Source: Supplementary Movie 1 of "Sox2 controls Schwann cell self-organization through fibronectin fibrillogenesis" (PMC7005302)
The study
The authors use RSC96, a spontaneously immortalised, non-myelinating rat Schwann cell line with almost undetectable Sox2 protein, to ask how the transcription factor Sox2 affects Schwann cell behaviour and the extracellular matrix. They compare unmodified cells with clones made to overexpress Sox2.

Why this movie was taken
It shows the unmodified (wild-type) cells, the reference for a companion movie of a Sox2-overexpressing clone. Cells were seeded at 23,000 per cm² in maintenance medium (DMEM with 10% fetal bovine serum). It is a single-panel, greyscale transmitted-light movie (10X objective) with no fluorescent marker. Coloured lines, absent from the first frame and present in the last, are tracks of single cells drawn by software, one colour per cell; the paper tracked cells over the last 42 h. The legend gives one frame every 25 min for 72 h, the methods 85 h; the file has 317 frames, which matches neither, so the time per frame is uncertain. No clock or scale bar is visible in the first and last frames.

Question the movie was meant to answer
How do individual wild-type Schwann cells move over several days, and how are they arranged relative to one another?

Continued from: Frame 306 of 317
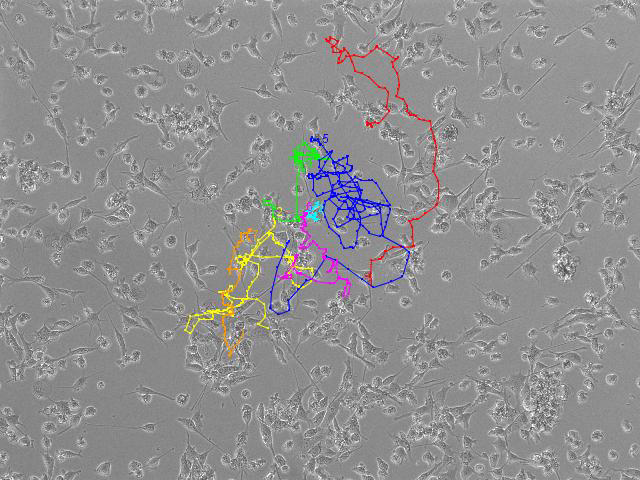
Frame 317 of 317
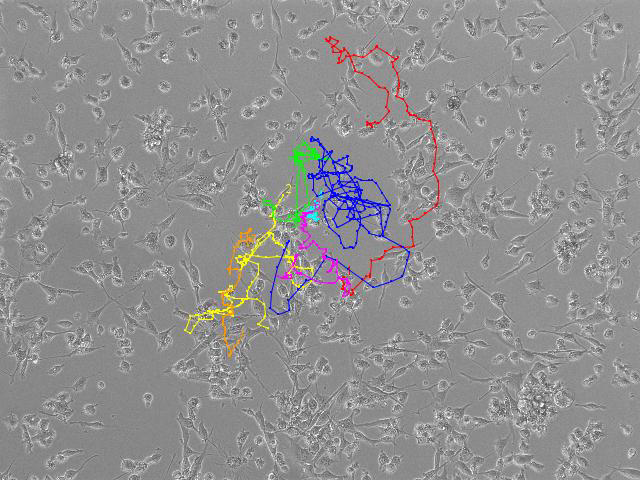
The Schwann cells end the movie still migrating and re-clustering, with no settled pattern, but more slowly than at any earlier stage. Two clumps in the left half tighten at different moments: the one left of the upper centre shrinks into a highly refractile knot mid-interval, then dulls as it drifts. Its neighbour first loosens, then compacts into a dark core with radiating processes. Contraction probably outpaces grip, then some cells respread. Meanwhile the compact clump at the right opens out, and the lower-right column becomes rounder.

Cell 1 slows beside the outer end of cell 6's old track, ending its long run, and cell 2 makes a fresh run upward. Cell 3 returns late beside the line of its earlier upward run, covering most of the way in a single frame. A thin process already spans this route beforehand, so a rapid pull along it is possible, but no body can be resolved on the way and a tracking swap remains as likely. The earlier upward run, with a body at its tip in successive frames, is better supported.

Spindles and clumps coexist without common alignment, the low-Sox2 baseline: clustering is local and reversible.

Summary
The RSC96 Schwann cells move by extending processes, anchoring their tips and probably using actomyosin to draw their bodies along. Opposing anchorages let a cell reverse without rounding up (frames 22-31). Neighbours pull on one another through short-lived contacts, so chains, hubs and clumps form, break and re-form. Early on, sparse, long-processed cells swap partners within a few frames (1-43). They then spread into bare substrate, and refractile clumps become prominent (69-151). Late on, whole clumps drift, and two fuse and are then drawn out (266-306). The large granular sphere stays intact throughout and is apparently towed by attached cells.

The population grows: automated counts rise by about a third by frame 70, stay roughly level to about 130, and end about 60% above the start. One division is clear (32-33), although entry from outside could contribute. Motility falls late: the typical shift between frames changes little until about frame 230, then roughly halves by the end.

If the movie spans 72 h, a frame is about 14 min, frame 43 is near 10 h and frame 151 near 34 h. Tracks first appear at frame 125; fitting the stated last 42 h into the rest gives 13 min per frame. Relative to body size, cells also move less per frame here than in the authors' short wild-type movie taken every 25 min, which favours the shorter interval, but these times remain provisional.

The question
The movie answers this partly. Arrangement is clear: single cells, spindles, local strands and reversible clumps coexist, with axes pointing in many directions and no field-wide alignment (frames 1, 43, 151, 317). In the companion Sox2 clone, a culture already denser at its start becomes a continuous sheet of aligned streams, with tracked cells following nearly parallel paths, so the missing alignment here is a real contrast, although starting density differs and it is one clone.

Movement is shown for only seven cells, tracked from frame 125 or later. They alternate between pauses, reversals and runs: cell 1 makes a long sustained run (306), cell 2 shuttles, cell 5 loops repeatedly through one area (186-317), and cell 4 is sedentary. Cell 3's upward run shows a moving body at its tip, but its single-frame return could be a tracking swap. Speed in real units cannot be trusted without a scale and frame interval.

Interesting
1. The cells slow and appear to carry fewer very long processes per cell after the first third of the movie. A crude line count, which misses many processes, is lowest around frames 180-200 and partly recovers late, when density is highest, so density alone may not explain it. Contact, medium depletion or altered matrix could act. I am confident of the slowing, less so of the processes, and not of the cause. Measuring both across seeding densities, with and without medium changes, would separate these.

2. Clumps contract, loosen and merge despite low Sox2 (111, 306, 317). Cell-cell pull may intermittently exceed grip on the dish. I am confident of the reversibility, but the mechanism is a guess. Traction-force imaging, with N-cadherin blocking or myosin inhibition, would test it.

3. Strands keep their axes while bodies change along them (111, 151), and cell 2 almost retraces its route (186). Anchored processes or deposited matrix could act as tracks. I am fairly unsure, because identities are hard to follow. Sparse membrane labelling with live fibronectin imaging, then cutting a strand by laser, would show whether cells follow it.

